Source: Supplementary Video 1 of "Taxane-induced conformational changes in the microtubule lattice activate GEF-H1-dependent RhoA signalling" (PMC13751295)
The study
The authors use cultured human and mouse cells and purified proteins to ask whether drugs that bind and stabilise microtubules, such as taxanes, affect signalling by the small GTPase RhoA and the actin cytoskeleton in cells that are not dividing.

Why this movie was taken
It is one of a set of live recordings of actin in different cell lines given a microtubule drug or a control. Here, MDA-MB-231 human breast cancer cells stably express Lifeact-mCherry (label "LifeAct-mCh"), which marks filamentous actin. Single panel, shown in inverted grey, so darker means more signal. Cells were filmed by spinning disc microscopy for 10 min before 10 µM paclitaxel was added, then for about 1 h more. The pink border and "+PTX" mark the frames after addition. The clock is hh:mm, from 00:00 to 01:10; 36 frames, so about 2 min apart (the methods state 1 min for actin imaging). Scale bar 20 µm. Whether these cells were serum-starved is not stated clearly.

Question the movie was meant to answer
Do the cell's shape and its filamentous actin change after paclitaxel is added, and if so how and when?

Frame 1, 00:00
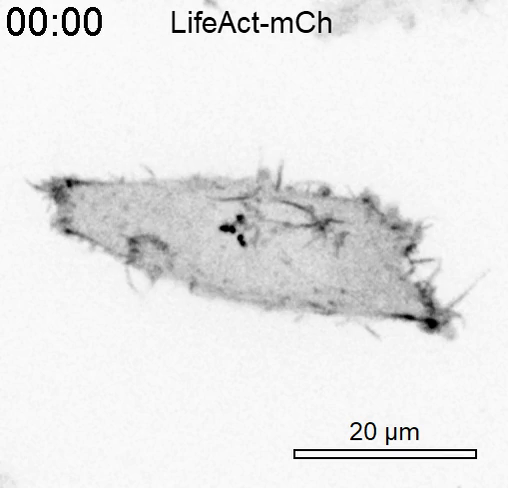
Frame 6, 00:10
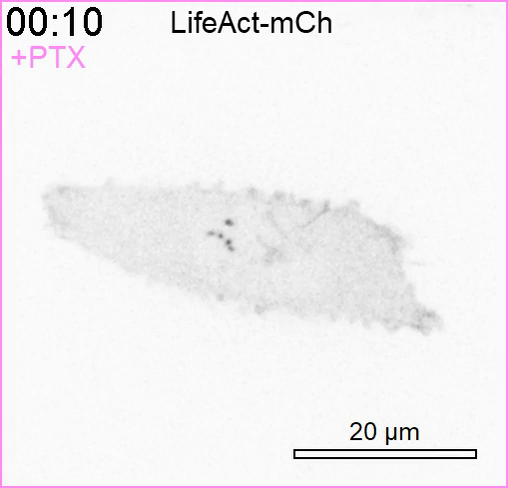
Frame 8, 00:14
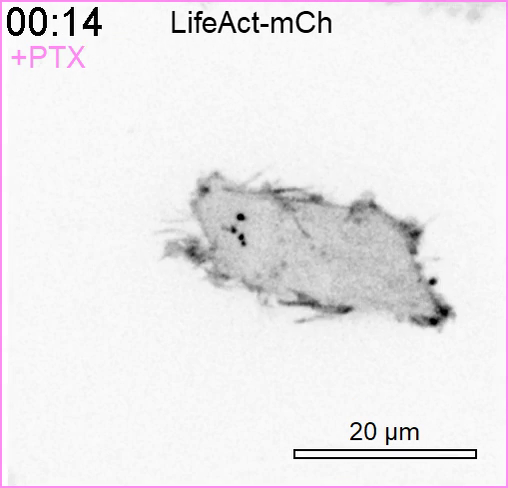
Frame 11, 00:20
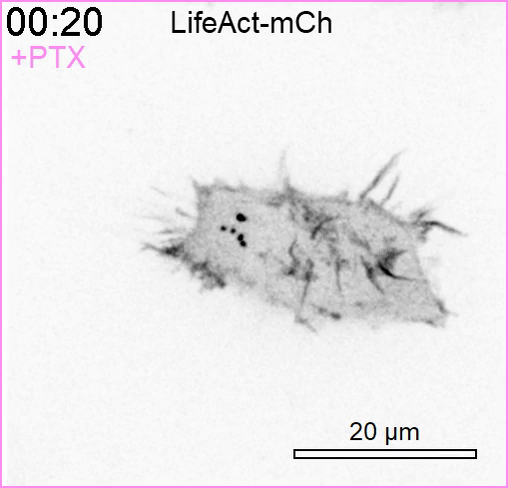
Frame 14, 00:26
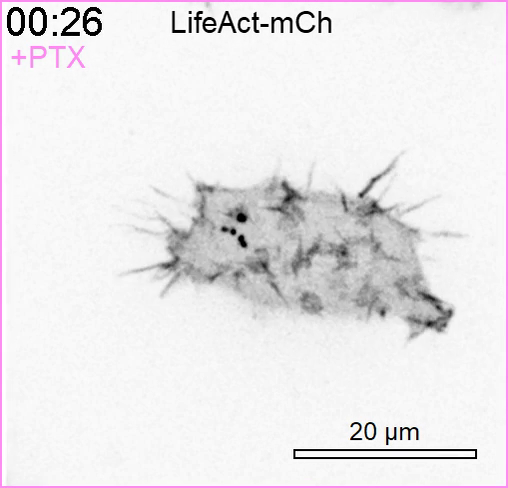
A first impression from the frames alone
A neighbouring margin seems to leave the field after paclitaxel and return about 30-45 min later, roughly in step with the main cell. Seen: a faint Lifeact-containing patch lies along the field edge before drug (00:00-00:08). When exposure recovers at 00:14 only a trace remains, and little is visible through about 00:34. It is modestly back by 00:38, and from 00:54 to 01:10 it again occupies a broad strip. Inference: this could be a second cell that retracted and re-spread on a similar schedule, giving a partial replicate in a movie treated as n=1. It would weaken chance tail release as the explanation. Caveats: only a sliver is in view, it is dim, and it may be a lamella fluctuating on its own or material other than a cell.

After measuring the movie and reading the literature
Neighbour's edge was already retreating before paclitaxel
One second cell's edge at the top of this breast-cancer movie does leave the view around the time paclitaxel is added and later comes back, but it was already pulling back for several minutes before the drug and most of it returned about 15-20 minutes after the main cell had recovered, so it cannot be counted as a second example of the drug's effect.

The question was whether a second cell at the top of the field retracts and re-spreads with the main cell, giving a partial replicate of the paclitaxel response. The decisive tests (uncropped field, longer baseline, DMSO movie of this line) cannot be run; what follows rests on one sliver.

The object is real. A faint actin-containing margin is present before drug, nearly gone from 00:16 to 00:32, and broad from 00:54, at every threshold tried. It is probably a cell: the returning margin has rounded knobs, and averaged frames show a thin line left in place where the margin had been, consistent with a retraction fibre. Registration shifted the image sideways, but no vertical padding or main-cell displacement was found that could hide a 4 µm strip.

The timing does not fit a drug-triggered response. The left half of the sliver, normalised to main-cell cytoplasm, fell 0.42, 0.37, 0.28, 0.15 from 00:02 to 00:08, all before addition, and was 0.05 at 00:10, when the main cell was still full size. The pre-drug line reaches zero at 14.6 min unaided. A retraction that began before drug is one of the finding's own refutation criteria. Most of the recovery is also out of step: the main cell half-recovers at 00:30 and reaches 90% at 00:38; the sliver does so at 00:50 and 00:52, then overshoots to about twice baseline while the main cell stays flat. Against this, the small right half flickers at 00:14 and is often back at its pre-drug area from 00:34, near the main cell's schedule, and the overall area correlation is about 0.7, though frame-to-frame changes do not track each other.

That neighbours respond is better shown elsewhere in the paper, in 2 of 2 other paclitaxel movies. An HT1080 top-edge neighbour goes from 0.93 of baseline at addition to 0.03 within five minutes, leaving thin strands, and returns only briefly. In 1205Lu two central cells contract within minutes. Three of three neighbours measured in discodermolide and DMSO movies persist, at 0.74-1.31 of baseline. One of them, however, swung from 0.68 to 1.17 before any drug, so thin margins do move on their own.

The paper states that cells of all three lines round up quickly and then slightly re-spread. An independent paper reports GEF-H1-dependent loss of cell area under paclitaxel in U2OS. I found no mention of this edge cell in what I read.

Verdict: a neighbouring margin that was already withdrawing, with an undetermined drug contribution. It should not be counted as a second responder, and does little to argue against chance tail release in the main cell.

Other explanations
1. Drug-triggered contraction and re-spreading of a second cell, a true partial replicate (about 20%). For: 2 of 2 sister paclitaxel movies; long absence of the left half to about 00:46; thin line left behind; right-half return from about 00:34. Against: fall starts by 00:04, is almost complete in the left half at 00:10, and most of the return is late.
2. Purely spontaneous lamella cycle with no drug effect (about 17%). For: pre-drug trend; irregular right half; one discodermolide-movie neighbour sliver rose from 0.68 to 1.17 of baseline within 8 min before any drug, so thin slivers of this line do swing without drug. Against: none of the 3 measured control neighbours vanished, although they are not matched to so thin and dim a sliver.
3. Debris, drift, registration or exposure artefact (about 3%). For: registration padding, two dim frames, faint signal. Against: no vertical padding, steady main-cell edge, absence continues for over 20 min at normal exposure, line stays in place, knobbed margin.

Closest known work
PMC13751295 (source; opened, parts read): nearest. Reports paclitaxel contraction then slight re-spreading in the same cell line; no neighbour or synchrony analysis found. What is left is only the timing of one edge sliver, which does not support a new claim.
PMC13559774 (Mol Oncol 2026; opened, abstract and Results 3.1-3.2 read): paclitaxel 100 nM for 3 h reduces area of U2OS cells; GEF-H1 depletion abolishes it. Same direction of effect; differs in cell line, dose, and fixed endpoint in the sections read.
PMC7985374 (MDA-MB-231 morphodynamics in confinement; abstract seen only, not opened): a lead for drug-free shape changes, not a match.

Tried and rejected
Simple correlation of sliver and main-cell area looks encouraging (Spearman 0.67 overall, 0.70 after drug) but both curves are slow U shapes; lagged and difference correlations do not show synchrony. A first neighbour measurement in the discodermolide movie gave false zeros from a bad background estimate and was redone with a background mode. A strip measured at the top-left of the 1205Lu movie overlaps the drawn labels and was not used. Drift and exposure were tested and do not explain the disappearance. Micrometre values rest on a scale read from the contact sheet. Searches for addition artefacts, rapid taxane retraction and spontaneous MDA-MB-231 edge cycles gave no closer match.

